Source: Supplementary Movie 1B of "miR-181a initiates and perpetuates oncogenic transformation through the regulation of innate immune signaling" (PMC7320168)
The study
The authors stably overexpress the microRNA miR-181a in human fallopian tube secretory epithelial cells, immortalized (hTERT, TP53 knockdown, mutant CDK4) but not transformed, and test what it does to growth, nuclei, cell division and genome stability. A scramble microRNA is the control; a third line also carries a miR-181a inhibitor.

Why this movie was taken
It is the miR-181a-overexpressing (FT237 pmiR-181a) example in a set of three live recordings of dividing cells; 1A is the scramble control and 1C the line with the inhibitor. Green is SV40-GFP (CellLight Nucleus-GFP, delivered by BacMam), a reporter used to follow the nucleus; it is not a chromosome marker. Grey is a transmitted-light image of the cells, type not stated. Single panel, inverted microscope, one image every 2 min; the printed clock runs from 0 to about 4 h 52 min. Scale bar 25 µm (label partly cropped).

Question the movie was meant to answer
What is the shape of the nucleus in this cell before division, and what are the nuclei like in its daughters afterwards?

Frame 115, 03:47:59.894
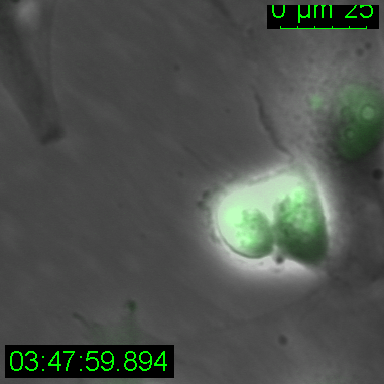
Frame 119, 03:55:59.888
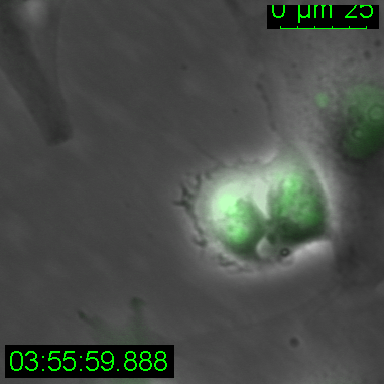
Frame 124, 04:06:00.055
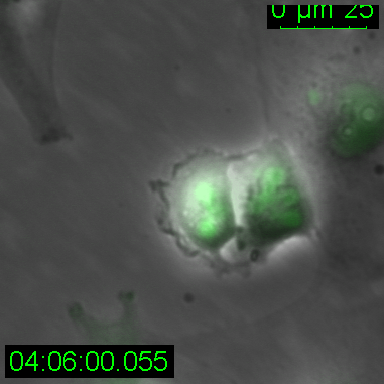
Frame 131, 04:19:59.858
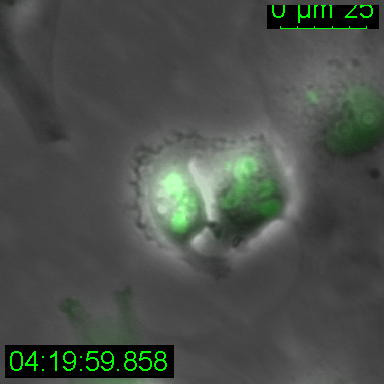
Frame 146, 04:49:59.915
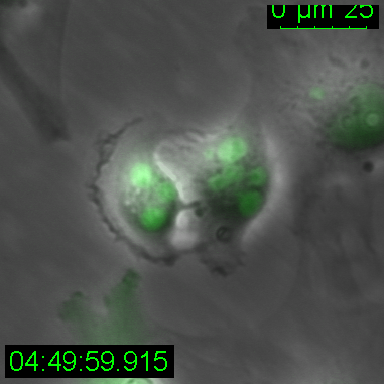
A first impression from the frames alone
One division turns a two-part nucleus into about nine compartments, shared unequally (three and about six). Frames show: the mother has a main body and one lobe, but GFP first gathers in several bodies in each daughter and these become more distinct up to 98 minutes after anaphase. Abnormal daughter nuclei were the expected readout, so the fragmentation itself is not a surprise. The increase and the inequality are. Established knowledge: the envelope fully opens at mitosis, so a lobe need not be inherited as a lobe. Inference: new fragmentation arose during anaphase or envelope assembly, perhaps from dispersed chromosomes, rather than being copied from the mother. Hidden bridges between bodies could lower the count.

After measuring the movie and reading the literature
Lobed cell gives daughters with more lobed nuclei
In one filmed division, a cell whose nucleus looked like one body with a side lobe gave two daughters whose nuclei were clusters of about three and five to six lobes holding nearly equal amounts of reporter, an outcome of faulty division that was already known and that the source paper also shows.

What could not be tested comes first: Movie 1B has no DNA or lamin label and no depth, and the supplementary figures that summarise this experiment were unavailable. Everything below about cause is inference.

The miR-181a cell in Movie 1B enters mitosis with a nucleus made of one body and a side lobe. I removed the grey image by subtracting red from green. The mother is one object of about 250-275 um2 in every sampled frame. At the end the left daughter has three lobes and the right five, or six with a tiny bud, so the first reader's count is about right for this one division.

Three parts of the claim need trimming. These are not shown to be separate compartments: at a low threshold each daughter is almost always one outline. The sharing is unequal in number only: GFP is split 52:48. The slow increase over 98 minutes cannot be read as continued splitting, because halo, rounded cells and clipping hide lobes early.

The likely cause is partly visible. The cell stays round for about 56 minutes without a plate that I can see, then constricts within about four minutes, leaving irregular dark material on both sides. The inhibitor-line movie shows a plate and two anaphase bars; the scramble movie is clipped and cannot be compared. Movie 3C, with a histone label, repeats the event: a bilobed mother, a spiky mass, two multilobed daughters. So 4 of 4 daughters in two miR-181a divisions are multilobed, against 0 of 4 in two control divisions. These are chosen examples, not rates. Against my reading, solidity misses the visible bilobe of the 3C mother, so it cannot exclude hidden lobes in the 1B mother, and the 3C sisters' lobe counts swap order over time.

I infer that poorly aligned chromosomes were wrapped in several lobes during envelope re-formation. That agrees with the first reader's inference. A mother with hidden stacked lobes remains the main rival.

The paper already reports multilobed and multinucleate cells, lagging chromosomes and abnormal parents giving abnormal daughters, and Fig. 3f displays multilobed daughters. Nuclei were scored only as normal or abnormal. Elsewhere, CCAR2 loss and checkpoint inhibition give lobulated nuclei, and same-cell before/after shape has been measured for mitotic slippage.

The observation is real but ordinary for a chromosomally unstable division. The useful residue is a test: whether lobe number resets, persists or escalates per division, using lamin and DNA in 3D.

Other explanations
1. Mother already had as many lobes, stacked in depth; about 15% as the full explanation. For: single focal plane, clipped area, and solidity misses a visible bilobe in 3C. Against: the same two-part view holds for over 2 h while the cell moves.
2. Fully separate micronuclei rather than lobes (about the form, so it can be true together with the best explanation); about 25% for at least some bodies. For: some right-hand bodies separate at higher thresholds and in one frame at 30%; 3C has a clearly separate small body. Against: otherwise one outline per daughter at 30%. Blur makes this undecidable.
3. Lobes pinched after assembly by the cytoskeleton, in softened nuclei (as after mitotic slippage, PMC13672370); about 10%. For: lobes sharpen as cells spread; in 3C lobes also become clearer over tens of minutes. Against: several bodies are present as soon as GFP can be read (frames 113-117), though those frames are partly clipped.
4. Display artefact; below 3% for late frames, but it does distort the early time course.
5. Dying cells; below 5%: daughters respread and nuclei keep GFP.

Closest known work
Nearest, opened: PMC7320168 (source): same cells, abnormal mother to abnormal daughters, multilobed daughters shown in Fig. 3f.
Nearest outside, opened in passages: PMC9174277 (CCAR2): knock-down in A549, HeLa, IMR-90 and WI-38 gives multilobulated nuclei, shortened prometaphase, lagging chromosomes, delayed cytokinesis, still two daughters. Same kind of outcome; different gene; scored as cells with multilobulated nuclei.
PMC13258145 (passages): reversine (MPS1 inhibition) gives micronucleation and lobulated nuclei in BJ-5ta; drug-induced, fixed cells.
PMC13672370 (passages): same-cell G2-versus-G1 circularity and solidity, the closest before/after measurement; slippage without division, softness mechanism.
PMC7289584 (review, passages): coordination of segregation and envelope assembly makes a single nucleus.
PMC4562906 (abstract only): oncogene-induced aberrant mitosis with multinucleation.
Left as new: only the per-division lobe count of one cell (about 2 to 8-9, three versus five to six).

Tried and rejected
Connected components alone: one object per daughter, so they cannot count lobes. First scramble count was contaminated by the printed clock; redone with a clean box. Peak counting and solidity both fail on the clipped Movie 3C mother (1 peak, solidity 0.98 for a visibly bilobed nucleus, about 2,000 saturated px), so the 3C before/after comparison rests on the pictures; its daughters are 0.86-0.90 from frame 97. Peak counts of 3C sisters are unstable (frame 97: 1-2 vs 3; frame 117: 2-4 vs 2; frame 130: 4-5 vs 2) with H2B signal 388 vs 363 (52:48, not background-subtracted). A bilobed neighbour in 3C also enters mitosis, and a smooth round nucleus appears near it; I could not link the two, so it counts neither for nor against. Growth in lobe count as splitting over time: rejected (halo, clipping). Unequal lobe number as unequal content: rejected (GFP 52:48). The absence of a plate was not measured. Four further searches gave no paper counting lobes mother against daughter.

